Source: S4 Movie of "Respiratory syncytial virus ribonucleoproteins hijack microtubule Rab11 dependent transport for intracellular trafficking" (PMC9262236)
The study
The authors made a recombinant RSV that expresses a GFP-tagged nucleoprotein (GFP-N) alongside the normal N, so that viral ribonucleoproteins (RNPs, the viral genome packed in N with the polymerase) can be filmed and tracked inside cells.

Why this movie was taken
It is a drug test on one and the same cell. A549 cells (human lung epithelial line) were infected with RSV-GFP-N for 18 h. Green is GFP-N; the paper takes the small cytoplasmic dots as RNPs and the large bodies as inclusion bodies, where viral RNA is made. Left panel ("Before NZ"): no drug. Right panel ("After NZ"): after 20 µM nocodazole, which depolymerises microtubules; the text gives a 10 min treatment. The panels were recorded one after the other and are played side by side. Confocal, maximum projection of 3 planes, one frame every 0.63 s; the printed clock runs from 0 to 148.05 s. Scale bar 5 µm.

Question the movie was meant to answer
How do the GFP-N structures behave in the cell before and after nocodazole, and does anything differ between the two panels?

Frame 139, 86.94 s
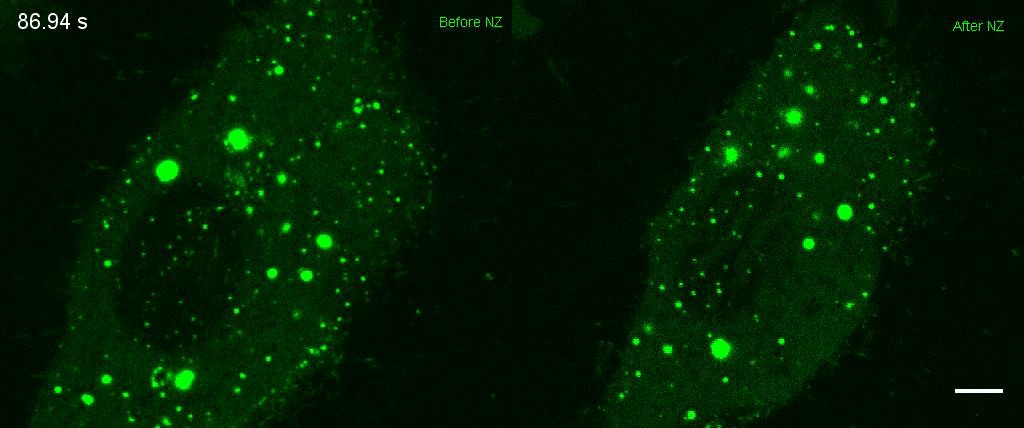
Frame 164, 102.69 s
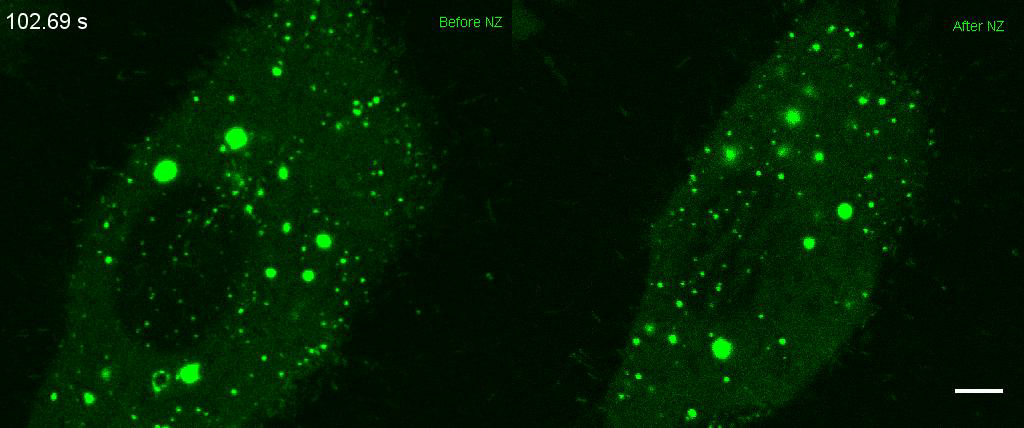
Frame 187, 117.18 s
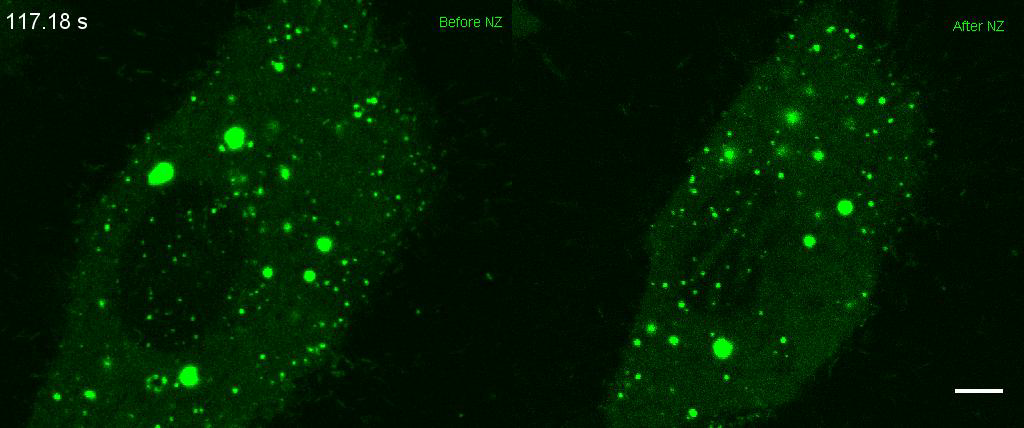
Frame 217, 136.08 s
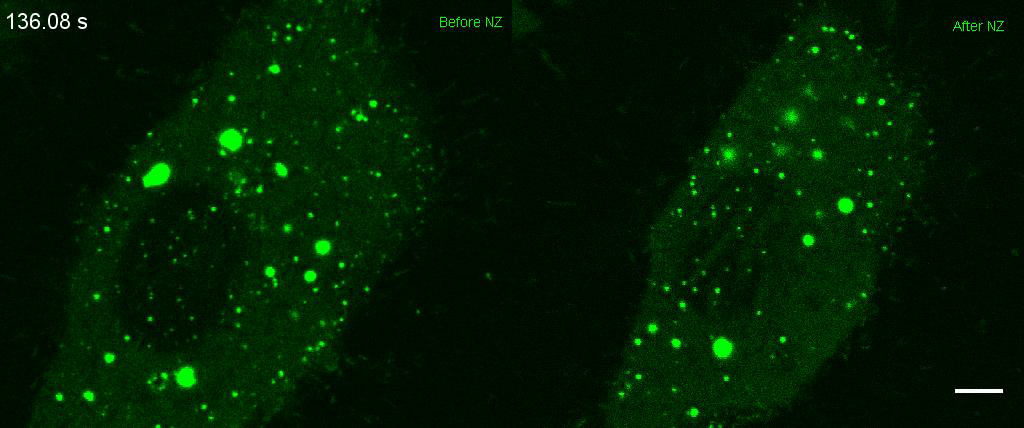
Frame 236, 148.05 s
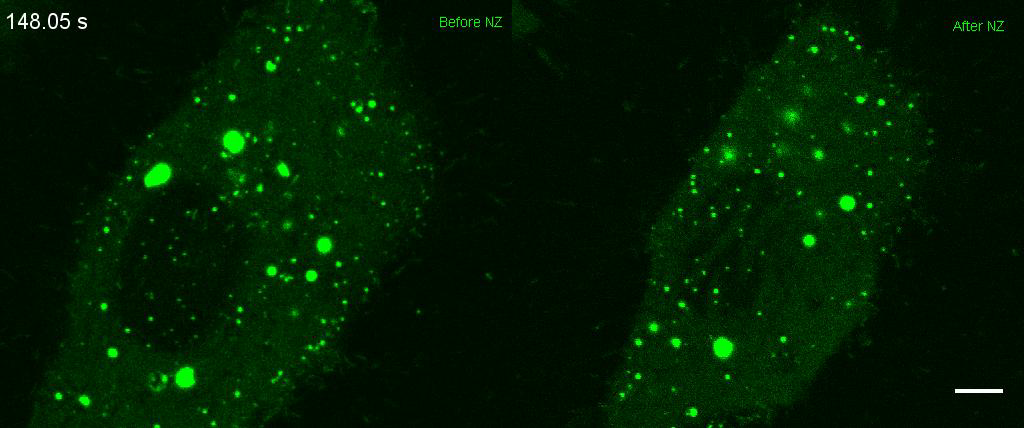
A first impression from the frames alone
A second, smaller inclusion body also elongates and turns its axis, and both bodies end up lying roughly tangential to the nucleus. The notes follow only the outer large body. The smaller one is blurred and roundish early, becomes oval by about 92 s, and its long axis then tilts by about 125–148 s while the large body becomes teardrop shaped. The two axes point in different directions, but each lies roughly along the nearby nuclear margin. Inference: the bodies may be aligned by perinuclear filaments or squeezed between the nucleus and other structures, rather than each being pulled by chance. A uniform cell stretch or drift would not give two different axes.

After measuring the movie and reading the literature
Two viral factories stretch into ovals
In one untreated infected cell, two droplet-like viral factories became oval on different axes, at first roughly along the line each was moving, and their match to the edge of the nucleus is not a rule in the paper's other films.

What cannot be tested here comes first: no movie shows these bodies together with microtubules or vimentin, or in 3D, so the cause of the shape change stays open.

Inclusion bodies of RSV are droplet-like and usually round. The first reader saw two of them in the untreated panel become oval on different axes and proposed that both align with the nuclear margin.

The shapes are there, in 2 of 2 named bodies of one cell. The large body goes from aspect ratio about 1.1 to 1.65 with a steady axis near 32° and becomes a teardrop. The smaller one rises into focus, looks round at frames 121-132, is oval (1.38) from frame 145 and turns from 94° to 131°. Its summed signal was still rising and its peak is clipped, so focus may explain part of its change. Two neighbours stayed round, three varied; drift was only 1-3 px.

Alignment with the nucleus does not hold as a rule. The small body is 30° off the tangent when it first becomes oval and reaches 4° only in the last block, 6 µm from the nucleus. Four of five elongated bodies in this panel end within 15°, but 14 others, 11 of them in four other movies, show no preference (median 44°, p = 0.42). A striking S6 teardrop is 75-83° off, drawn towards a cluster of RNPs.

The bodies' own movement fits somewhat better. The large body's axis is within 23° of its motion at 9 of 9 time points from frame 151, pointed end leading; but there motion and tangent coincide, so it cannot decide. The small body moves at nearly 70 nm/s towards 80° as it elongates on 81-95°, and 7 of 11 later points agree within 21°. Against this, it stays oval while nearly still, only 1 of 6 pooled windows in this panel agrees within 25°, 9 of 16 over four movies, and a strongly oval body in S5 after cytochalasin hardly moves. Bodies move less after nocodazole, yet moderate ovals persist there. I put local pulling at just under even odds, and microtubules as its source well below.

The passages read and Fig 4 report RNP motion, not inclusion-body shape. Negri bodies deform at barriers and VSV inclusions are round in nocodazole, so this is a small example of a known kind. The deciding test is SiR-tubulin with fast z-stacks: does the leading tip sit on a microtubule, and does the stretch relax when nocodazole is added?

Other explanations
1. Alignment by perinuclear filaments or squeezing against the nucleus (first reader). For: the two bodies end 4-6° from tangent; the 5 elongated bodies of this panel end at 68, 5, 14, 1 and 4° (uncorrected p 0.02, chosen after the fact); two large S5-before bodies end at 3 and 6°. Against: 14 other elongated bodies (11 in four other movies, 3 in the nocodazole panel) show no preference, median 44°, p 0.42; the small body was 30° off when it first became oval. About 15%; not excluded for the large body, 1.7 µm from the nucleus.
2. Focus change or tumbling of an already oval body. For: the small body's signal keeps rising and its peak is clipped. Against: the large body was bright throughout. About 30% for the small body, 10% for the large.
3. Fusion or overlap in depth. For: projected area grows, 472 to 561 px for the large body, 91 to about 120 px for the small (half-peak). Against: no second body or neck seen. About 10-15%.
4. Whole-cell stretch or drift: unlikely to account for it (two neighbours stay round, different axes, drift 1-3 px).

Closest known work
Nearest: PMC5498545 (opened), rabies Negri bodies: liquid, axial ratio <1.2 in 70% up to 16 h, later lose sphericity, 'can reversibly deform when encountering a physical barrier'. Same: a liquid viral factory deforming in live cells. Left as new: RSV, with axis, tip and path followed over time for two bodies.
PMC8230417 (review, opened): nocodazole gave round VSV inclusions; measles inclusions reach the perinuclear region with dynein. Differs: other viruses; no tip-leading stretch in the passages read.
PMC9524669 (opened), HPIV3 inclusions associate with microtubules and vimentin. Differs: fusion, not shape.
PMC5601476 (opened), RSV inclusions start as small spheres; granules inside them behave as liquid. Differs: no pulling or axis found.
PMC7512546 (abstract only): RSV inclusions spherical, with condensate features.

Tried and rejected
Tangential alignment as a rule: not supported outside this panel. Motion alignment as a rule: fails in this panel's pooled windows (1 of 6 within 25°). Global stretch, drift, repeated frames: not the cause. Limits: nuclear ellipses outside the Before panel were placed by eye and checked by overlay; the 14 comparison bodies are not all independent (S5 before and after, and this movie's nocodazole panel, show the same cells); a check used values copied from a check for bodies with maximum AR about 1.25 or more; one S7 object (AR 18.9) is not a body and was dropped; clipping at 255 hides inner structure and makes peak brightness uninformative.

